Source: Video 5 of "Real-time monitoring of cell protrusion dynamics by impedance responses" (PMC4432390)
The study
The authors follow how cultured cells change their adherent area after a growth factor is added, using electrical impedance recordings of cell populations alongside live microscopy of single cells, with drugs that block parts of the signalling or the actin machinery.

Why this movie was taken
It is the microscopy counterpart of an impedance experiment with CK-666, an inhibitor of Arp2/3-mediated actin branching. MCF10A human mammary epithelial cells stably express LifeAct-GFP (shown in greyscale; labels polymerized actin). They were deprived of EGF for 6 h, given 100 µM CK-666 one hour before stimulation and kept in it throughout, and stimulated with 5 ng/ml EGF at t = 0. TIRF microscopy, evanescent field depth 90 nm, so only the part of the cell close to the glass is seen. Single panel, one frame every 20 s; the printed clock runs from -60 s to 1720 s. Scale bar 10 µm.

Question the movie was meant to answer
With Arp2/3 inhibited, how do the cell edge and its actin behave before and after EGF is added?

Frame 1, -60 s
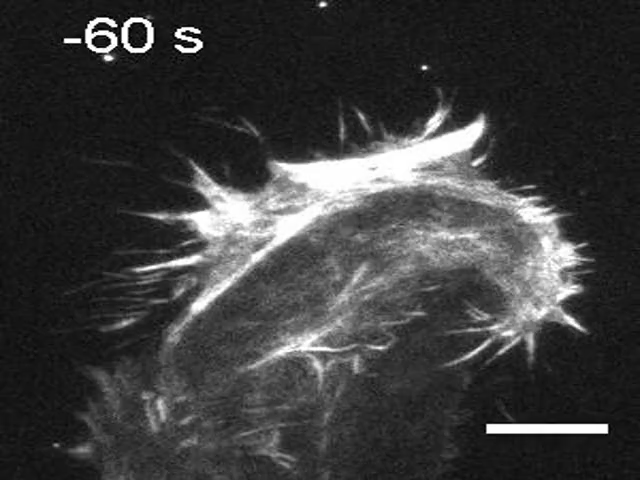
These are MCF10A mammary epithelial cells, with LifeAct-GFP reporting the polymerized actin that lies within about 90 nm of the glass. In epithelial cells generally, EGF binding to its receptor activates PI3K and Rac. Rac then turns on the WAVE complex, which drives Arp2/3 to nucleate branched filaments that push the membrane out as a broad lamellipodium. CK-666 holds Arp2/3 in its inactive state, so the experiment asks what the edge can still do with unbranched actin, built by formins and Ena/VASP and pulled on by myosin II, once EGF arrives.

The cell is now EGF-starved and has had about an hour in the drug. Its actin is mostly in bundles: a very thick one along the upper margin, another running obliquely beneath the left side, and many thin spikes around the left and right ends. I see no wide, smooth-edged lamellipodial sheet, which fits Arp2/3 inhibition, though starvation alone could also leave the edge quiet. The spikes could be filopodia or retraction fibres left by a withdrawing edge; one frame cannot separate these. The smooth margin bundle is probably contractile, spanning adhesive ends. A dimmer cell, apparently a neighbour, lies below with short bundles of its own, perhaps anchored at adhesions.

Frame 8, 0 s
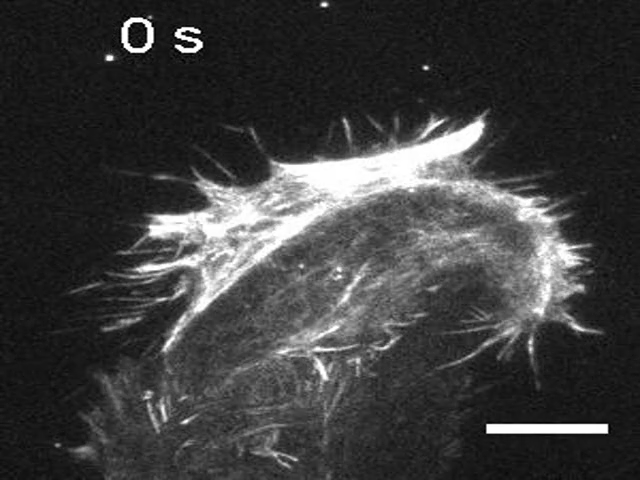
This interval is the cell's baseline before EGF can act, and the edge already protrudes even with Arp2/3 inhibited and growth factor absent. Around the lower right end, a few spikes lengthen stepwise, the downward-pointing one by roughly 2 µm in the minute. That makes them growing filopodia, since a passive retraction fibre would not extend. Formins or Ena/VASP probably elongate their filaments, which need no branching. Other spikes, along the top and left, sway or change shape, and some could still be retraction fibres.

On the upper left, a narrow, actin-rich lobe fills in along a spike and carries the edge there nearly 4 µm outward, mostly after -40 s. Membrane can therefore advance along an existing spike without EGF, either with little branched actin or with Arp2/3 that escaped the drug. Behind it, dense clumps loosen into finer strands, while the oblique bundle sharpens toward its lower end, perhaps through myosin II pulling filaments into line.

The thick margin bundle holds its position, suggesting steady tension. A few actin puncta appear beneath the cell body and persist; their identity is unclear. No broad lamellipodial sheet forms, but later advances must be judged against this ongoing activity.

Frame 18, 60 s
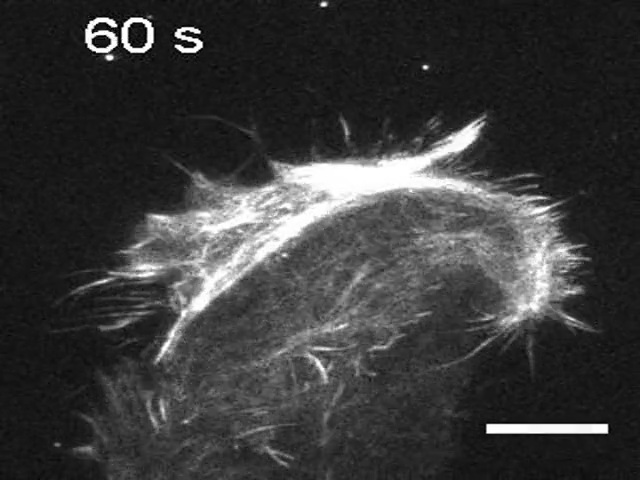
In the first minute of EGF, the cell rearranges its contractile actin and only begins to web the gaps between its left spikes. There, thin membrane with faint actin joins neighbouring spikes from about 40 s, and the edge between them gains roughly 1-2 µm in places by 60 s. This continues the kind of spike-guided advance already present before EGF, so it cannot yet be called a response.

The thick margin bundle, steady until now, bows inward toward the arc beneath it while its outer tip stays put, and that end thins into separate strands, most clearly in the last 20 s. This looks like myosin-driven shortening against a fixed adhesion, although filament loss could also thin it. Several spikes above stay in place as the margin withdraws by about 1 µm, so these behave as retraction fibres.

Beneath the cell's centre, a forked actin bundle present since the start loses about a fifth of its signal, probably as its filaments disassemble or lift away. The oblique bundle instead thickens and its lower end extends roughly 1 µm. At the right end, spikes persist, but the downward filopodium that was growing now shortens slightly. Most puncta beneath the cell fade. EGF signalling can start this fast in other cells, but baseline remodelling could explain the same changes.

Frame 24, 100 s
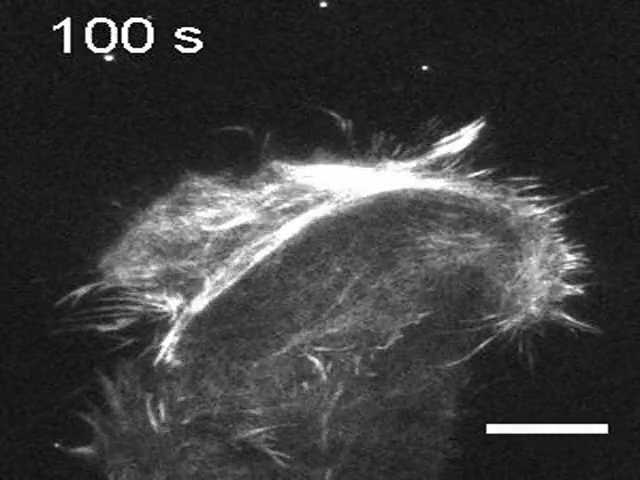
The cell now pushes out a broad sheet on its left side, its clearest response since EGF was added. The narrow lobe seen before EGF reached as far locally, but this front is much wider. By 80 s actin-poor membrane has filled the gaps between several spikes, advancing up to 2-3 µm within 20 s, and by 100 s the ragged edge has become a smooth convex front.

It looks like a lamellipodium despite CK-666. Some Arp2/3 may escape the drug, which in reconstituted assays spares branching by complexes containing ArpC1B (PMC11316031). Alternatively it may be a pseudopod: Arp2/3-inhibited MCF10A cells push these out as membrane-cortex attachment weakens, with little need for myosin II or formins (PMC4072770). Because TIRF sees only membrane near the glass, an overhanging edge settling down could contribute.

Contractile structures loosen at the same time: the oblique bundle thins and its lower end splits, the outer end of the margin bundle separates further into strands, and the forked bundle beneath the centre keeps fading. Local relaxation could ease protrusion. The lower left spikes persist, with actin gathering at their bases. At the right end, the dense actin band disperses into a mesh with little edge advance, so the response is polarized so far.

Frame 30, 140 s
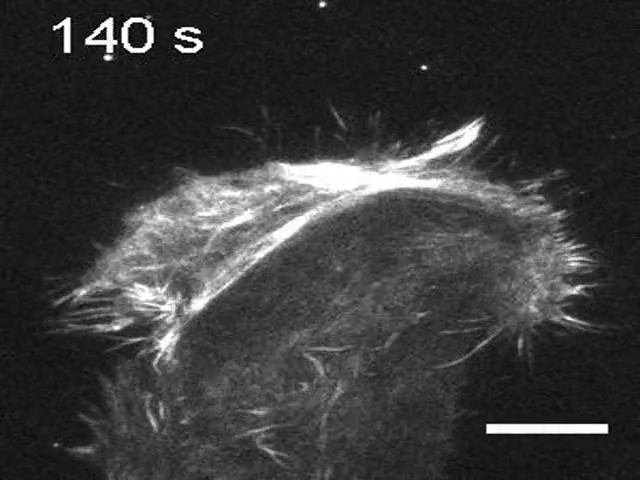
The left sheet goes on spreading, but unevenly. It now advances mainly along the uppermost of the lower left spikes, where actin-filled membrane extends roughly 2 µm toward the spike's tip, while the notch beside the thick margin bundle fills in by about 1 µm. Both steps show most clearly after 120 s. Between them the front gains little and turns from smooth and convex to straighter and ragged, with coarser strands behind it. An existing spike probably guides the membrane and offers adhesion, and the ragged edge would suit protrusion with little branched actin.

At the other spikes' bases, actin condenses into a bright fan of short bundles, perhaps as filaments flow inward and are gathered by myosin. Beside it a dark gap opens, meaning either local actin loss or membrane lifting beyond TIRF reach. The oblique bundle's lower end keeps fraying and dimming, and the forked bundle beneath the cell's centre has almost gone, so its region holds about half the signal it had when EGF was added. Contractile loosening therefore reaches well behind the edge. At the right end, the spiky edge still makes no comparable sheet.

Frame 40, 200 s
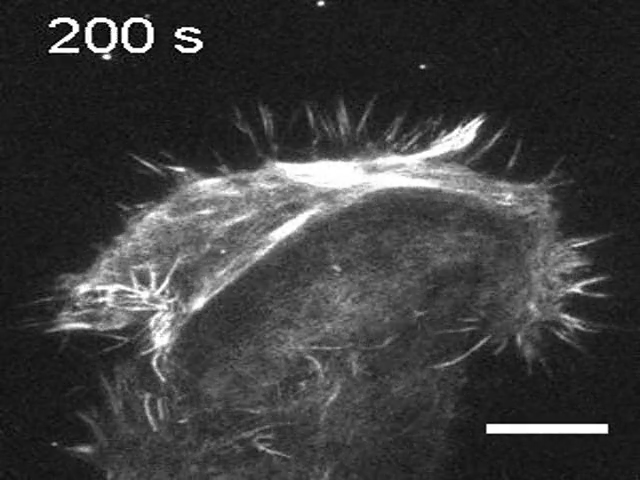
Protrusion shifts from a single spreading sheet to spikes and small fills around the edge. Along the upper margin, a sparse set of spikes becomes a dense row, most about 2-3 µm long, and others appear outside the left shoulder. The margin did not withdraw to leave this many, so at least some are probably filopodia built by formins or Ena/VASP rather than retraction fibres. Existing spikes settling into the TIRF zone could account for part of the increase.

The left sheet's convex front has nearly stalled, but actin-rich membrane webs the gaps between the lower left spikes. Beside them, the fan reorganizes by 160 s into a star, with arms reaching inward across the former dark gap; motors or crosslinkers may be gathering unbranched filaments into bundles. Just below, a hooked strand lengthens by about 1 µm.

The right end now joins in. At its shoulder, membrane fills the gaps among the slanting spikes between 140 and 180 s and leaves a short, almost straight edge, so the response is no longer confined to the left. Below it, many short spikes give way to fewer, longer clusters as the mesh dims, suggesting that neighbouring filopodia merge. The oblique bundle continues to thin, so contractile loosening persists there.

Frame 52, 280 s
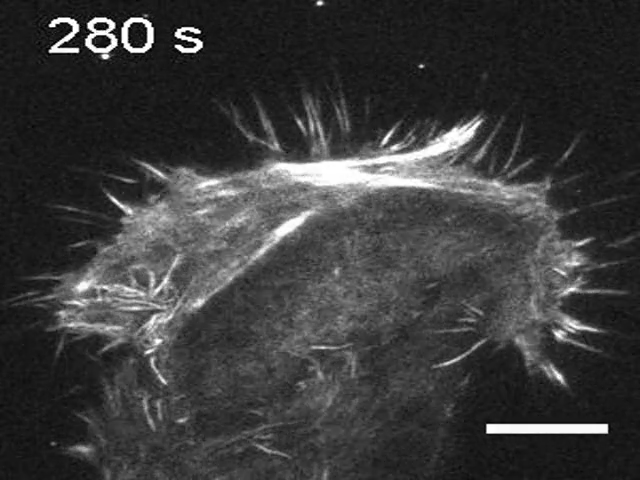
The cell now answers mainly by growing filopodia around much of its free edge. Spikes above the margin bundle reach about 2 µm further out, the left shoulder gains several about 2-4 µm long, and long thin ones extend from the right end. This outward growth, mostly gradual, makes settling into the TIRF zone a weaker explanation for the whole earlier increase and fits formin or Ena/VASP elongation, which doesn't require Arp2/3. Neighbouring spikes above the margin gather at their bases, probably by crosslinking or lateral drift.

At the lower right corner, a spike cluster becomes a thick, tapering protrusion about 2 µm longer, with actin mesh filling its base, so the right end now contributes too. The left sheet advances only in small lobes between shoulder spikes, suggesting that sheet growth remains limited. The star's arms persist while the clump below it disperses, and the oblique bundle's side strands fade, leaving its core intact: contractile remodelling continues without collapse.

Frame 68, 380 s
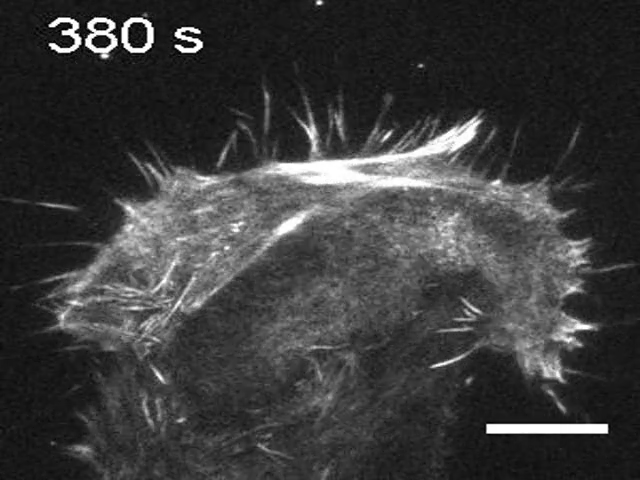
The right end now changes its mode of protrusion at its lower corner: actin-rich membrane fills the gap between the tapering corner protrusion and the spike cluster beside it, advancing the edge there by up to about 3 µm, mostly after 320 s. Higher up, the hollows between spike clusters hardly advance, so the front stays scalloped. The band behind this edge spreads into a diffuse mesh, mainly after 320 s, so its filaments may be disassembling or redistributing. The corner broadens and a thin tip shows roughly 2 µm further. Filopodia probably serve as scaffolds for this webbing, but broad sheet growth remains limited with Arp2/3 inhibited.

The thick margin bundle dims by about a tenth between 280 and 340 s, ending a decline under way since about 100 s, and begins to brighten by 380 s. Loosening of the contractile actin may therefore be giving way to reassembly. Beneath the cell body, a granular actin patch appears around 340 s and brightens through 380 s. This could be new cortical actin, or ventral membrane settling closer to the glass.

On the left, bright puncta emerge above the oblique bundle, whose lower part splits into strands, while the clump beside it resolves into roughly parallel bundles. Spikes along the upper margin lengthen, bend or shorten individually, so filopodial turnover continues without a coordinated advance there.

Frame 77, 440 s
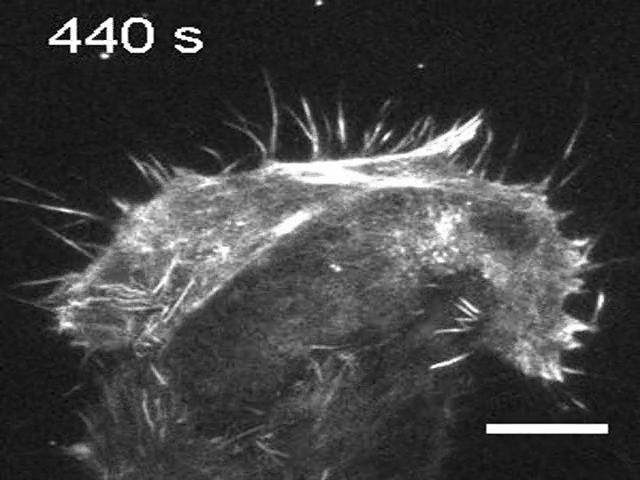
The cell now builds discrete actin puncta on its ventral side while its edge gains only a few per cent in area, chiefly where the lower right corner fills out. The granular patch beneath the cell body resolves by 400 s into bright dots, then brightens into a cluster. Puncta above the oblique bundle also gather into a brighter group, and a separate one appears beneath the dim central region around 420 s and strengthens. Such local assembly weakens the idea that the patch was only membrane settling closer to the glass. The puncta could be endocytic actin or podosome-like cores; both often use Arp2/3 in other cells, so residual activity or formin nucleation is possible.

The margin bundle brightens again, by roughly a fifth to a third, recovering most of what it had lost since the early spreading. A speck on the glass and the dim cell centre do not brighten with it, so this is probably renewed bundling of contractile actin rather than a change of focus.

Filopodia remain mobile. Above the margin, two neighbours converge at their bases while another tilts down and largely disappears. Long spikes appear beside the left shoulder, probably partly by swinging into the TIRF zone, since several micrometres emerge within 20-40 s. At the right end one filopodium arcs upward, then only its bent outer part remains visible.

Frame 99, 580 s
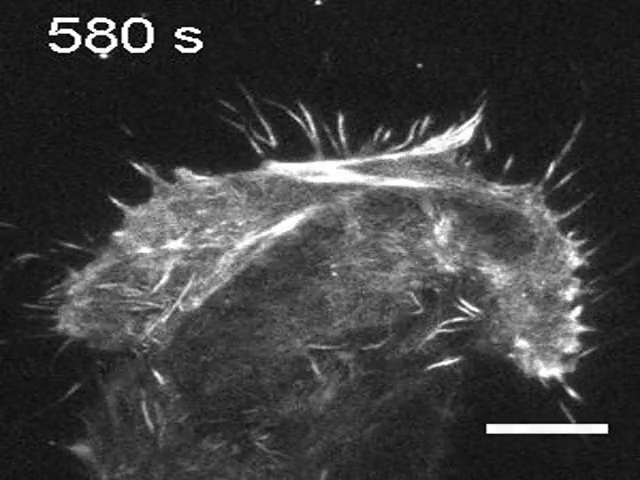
The cell now converts dispersed ventral actin back into bundles, while its outline advances only in one place. Most of the puncta under the cell body fade by about 500 s, leaving a compact, streaky patch and a finer fibrous mesh that becomes visible farther into the dim centre. Such short-lived dots argue against a stable podosome array; they could have been endocytic, or their filaments may have been recycled into the mesh. The oblique bundle strengthens as parallel strands gather along it, reversing its earlier loosening, probably through renewed myosin II alignment and crosslinking. Beside the inner concavity, a short bundle lengthens inward from roughly 3 to 6 µm, perhaps by formin-driven growth at an adhesion.

At the right end, the hollow between two spike clusters fills with actin-rich membrane and advances about 1.3 µm, mostly after 500 s, and the clusters give way to short, more evenly spaced teeth. A bent filopodium had been lying across this hollow, so it may have served as a scaffold. The left shoulder's long filopodia largely vanish after 480 s, by retraction or lifting out of the TIRF zone, and the edge behind them holds its position. The cell's area has stopped growing, and no broad sheet follows.

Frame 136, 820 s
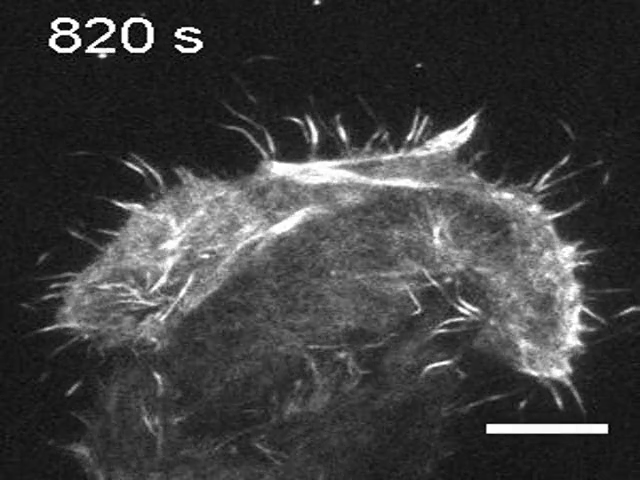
The cell has settled into near-steady turnover: it reshapes its actin but gains no area. Beneath the cell body, the streaky ventral patch condenses by about 680 s into a compact focus with fine filaments radiating from it, and a similar star forms among the lower left bundles. In HeLa cells, CK-666 likewise leaves small cortical asters, and such patterns there do not depend on myosin (PMC5316839). These arrays may therefore arise by crosslinking or by nucleation at a focus, though myosin could still gather the filaments here.

Toward the inner concavity, a thin oblique bundle appears and reaches roughly 3-4 µm by 820 s, apparently linking the ventral mesh to short bundles, perhaps at adhesions. The strands that had thickened the oblique bundle fade again, so that reinforcement was temporary.

At the right end, separate actin-rich teeth merge into a more continuous rim that carries the edge forward by only a few tenths of a micrometre, so polymerization there may be offset by retrograde flow. At the notch between the left shoulder and the margin bundle, the edge instead slips back by about half a micrometre. Long filopodia return at the left shoulder, and one at the upper right bends after a transient actin accumulation at its base. Spike dynamics therefore persist without a broad lamellipodium.

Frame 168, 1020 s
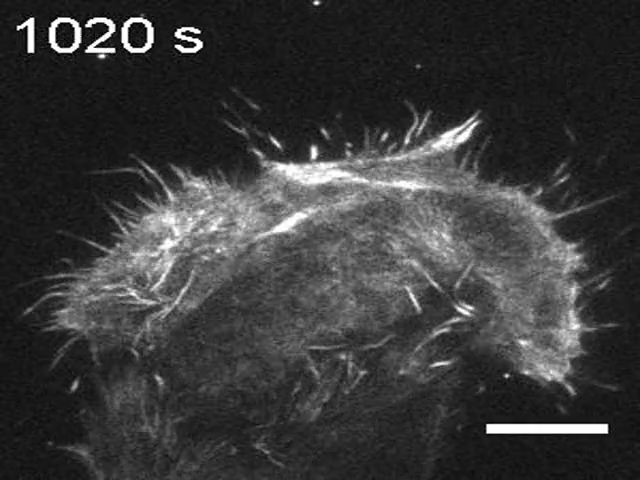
The cell now begins to withdraw parts of its edge while it takes its central actin aster apart. At the notch between the left shoulder and the margin bundle, the cell edge moves back by a further half micrometre or so, and a row of fine, evenly spaced spikes emerges with tips that stay almost where they were. These are therefore probably retraction fibres rather than new filopodia. At the right end the actin-rich rim thins and its edge also retreats by about 0.6 µm, suggesting that assembly there no longer balances contraction or inward flow.

The compact focus beneath the cell body stretches and dims by about 880 s, and by 980 s a broader, finely streaked mesh occupies the area, so the array is dynamic rather than a fixed end state. Its filaments were probably released as crosslinking or pulling eased, although new cortical assembly could add to the mesh.

Bundles form nearby at the inner concavity. A faint strand becomes a distinct bundle of about 2-3 µm, and a curved one lengthens from roughly 3-4 to 6 µm, mostly after 940 s; both may be anchored at adhesions. The oblique bundle instead loses much of its lower length, keeping a bright upper segment. Above the margin several filopodia persist only as short segments, through partial disassembly or lifting beyond TIRF reach.

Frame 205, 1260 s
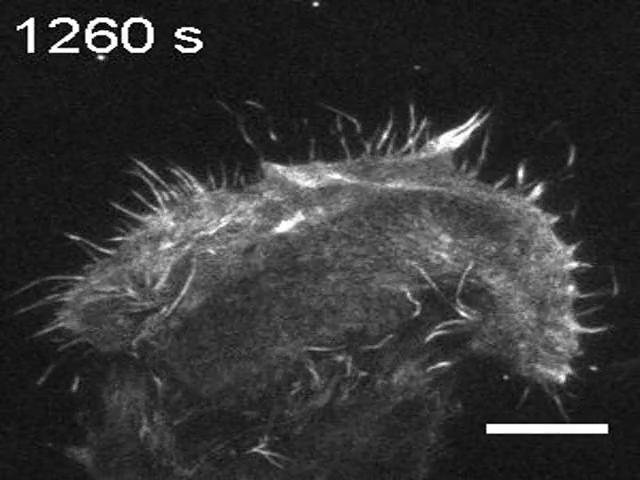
The cell is dismantling its long contractile bundles while spikes persist along its edge. The oblique bundle loses its remaining lower strands by about 1100 s and then its upper tail, leaving a compact bright remnant about 3 µm long. This corrects my earlier view that its core would survive. The margin bundle also dims, mostly after 1180 s. Bleaching may add to that, but the bright remnant argues for local filament loss, probably as crosslinking or tension falls.

At the inner concavity, a straight bundle bends into a hook by 1140 s and then an S, with its ends nearly fixed. It has probably buckled because tension fell, or because filaments grew between anchored ends. Its neighbours join at a shared point, while the 6 µm curved bundle shortens to about 4 µm.

Above the margin, which has not moved, separate fragments give way to continuous 2-3 µm filopodia, by elongation or by settling into the TIRF zone. At the left shoulder the spikes become more distinct and lengthen from roughly 1.5 to 2 µm, but about half of that comes from the edge withdrawing behind them. That row is therefore probably a mixture of retraction fibres and growing filopodia, and no sheet advances.

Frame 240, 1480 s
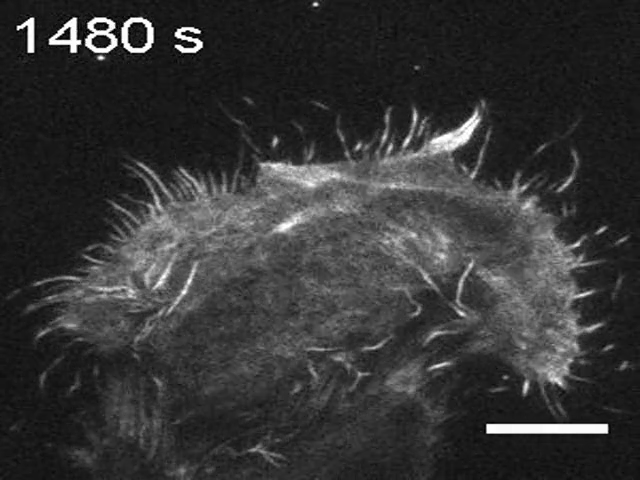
The cell now remodels individual filopodia and anchored bundles while its outline stays nearly fixed. At the upper right, a short filopodial segment joins into a looping filament about 7 µm long by 1360 s, and by 1480 s only separate pieces of it show. Elongation alone would probably not make such a loop; more likely a long, flexible filopodium bent down into the TIRF zone and partly lifted out again. Isolated segments also appear beyond the right edge after about 1400 s, again suggesting filopodia only partly in contact with the glass.

The oblique remnant keeps its place and slims slightly, staying close to 3 µm long, so the long bundle is not rebuilt. The ventral mesh forms streaks running toward the straight bundle at the inner concavity. That bundle and its curved partner keep their shared point, probably an adhesion, while the S-shaped bundle loses part of its upper arm and then faintly regains it. Filopodia and bundles persist without a lamellipodium, consistent with sustained Arp2/3 inhibition.

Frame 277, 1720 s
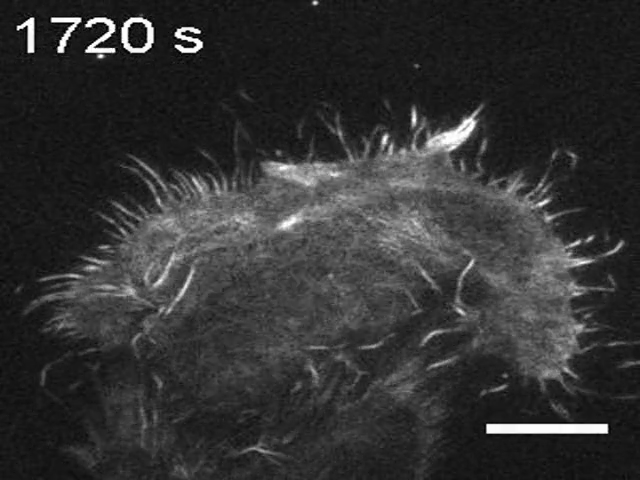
The cell ends the recording with active filopodia and a remodelling ventral network, but still no broad lamellipodium. Along the upper right shoulder, a row of short filopodia becomes denser, mostly after 1560 s. Beyond the right edge, detached segments are replaced by more continuous filopodia, one about 4 µm long, through elongation, settling onto the glass, or both.

At the inner concavity, the straight bundle loses its lower part from about 1640 s and separates from the point it shared with its curved partner, so that link was temporary. The remaining piece shows no obvious recoil, which favours filament disassembly over snapping under high tension. The S-shaped bundle loses its curl, leaving a straighter strand with a small kink. Above them, the patchy ventral mesh becomes finer, roughly parallel streaks, perhaps aligned by myosin, while the thin arc beneath the upper margin fades.

EGF was followed here by early, limited spreading, slight later withdrawal and persistent spikes. In the study's EGF-only movie, a cell instead spreads behind a broad, smooth front and roughly doubles its contact area within about 5 min. That contrast fits broad spreading needing Arp2/3, though one cell per condition cannot establish it.

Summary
In epithelial cells, EGF normally drives PI3K, Rac and WAVE to activate Arp2/3, whose branched actin pushes out lamellipodia. CK-666 should leave mainly linear actin, probably elongated by formins and Ena/VASP and gathered by myosin II.

Before EGF (-60 to 0 s), the cell already grew filopodia and pushed one narrow lobe nearly 4 µm along a left spike. Webbing between the left spikes began at 40-60 s and became a broad sheet by 80-140 s, while a forked bundle beneath the centre largely vanished and the margin and oblique bundles thinned. Sheet growth then slowed, the right shoulder filled (140-180 s) and filopodia multiplied (200-280 s). The lower right corner webbed outward by 380 s and a right-side hollow filled after 500 s. Contact area rose by about 150 µm², roughly a third, and peaked near 460 s.

After that the outline held and then slipped back locally, by about 0.5-1 µm at the left shoulder notch and right edge (580-1260 s), leaving spikes with nearly fixed tips. Ventral actin passed through puncta (340-440 s), a focus (about 680-820 s) and a streaked mesh (by 980 s). The margin bundle dimmed to about 340 s, recovered by 440 s and dimmed again after 1180 s. The oblique bundle partly recovered around 580 s, then shrank to a remnant by 1260 s.

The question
The movie answers this partly. Before EGF, the edge is spiky and protrudes only narrowly. After EGF, it makes a brief sheet on the left (80-140 s), then smaller webbed advances (140-580 s), and later abundant spikes with no net advance, some of them probably retraction fibres. Arp2/3 inhibition therefore left actin dynamic and filopodia intact, and did not abolish spreading. The study's other movies help: an EGF-only cell gains about 290 µm² within 5 min behind a smooth, continuous front, whereas a cell given EGF with the EGFR blocker Cetuximab hardly spreads. So CK-666 probably limits the response and replaces its broad front with spikes and webs. One cell per condition, a one-minute baseline that already protrudes, and no CK-666 movie without EGF leave both effects unproven.

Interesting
First, the early sheet advanced largely between existing spikes, so filopodia may scaffold spreading when branching is scarce. I am confident of the pattern, but not of the mechanism. Arp2/3 complexes that resist CK-666 (PMC11316031), a pseudopod from weakened membrane-cortex attachment, as in other Arp2/3-inhibited MCF10A cells (PMC4072770), or overhanging membrane settling are alternatives. Imaging Arp2/3 and a membrane marker, comparing CK-869, and adding a formin inhibitor would separate them.

Second, ventral puncta gave way to an aster-like focus and then a mesh. The sequence is fairly clear; continuity of the filaments is a guess. In HeLa cells CK-666 also leaves small asters, and patterning there does not need myosin (PMC5316839). Imaging myosin II, clathrin and cortactin, with and without blebbistatin, would test it.

Third, the long bundles dwindled while short ones formed and one buckled at the inner concavity (about 1140 s), which suggests falling tension. My confidence is moderate: the margin bundle recovered once, part of the edge withdrew, and bleaching may add to late dimming. Laser cutting, traction force microscopy and a mock-stimulated control would test it.

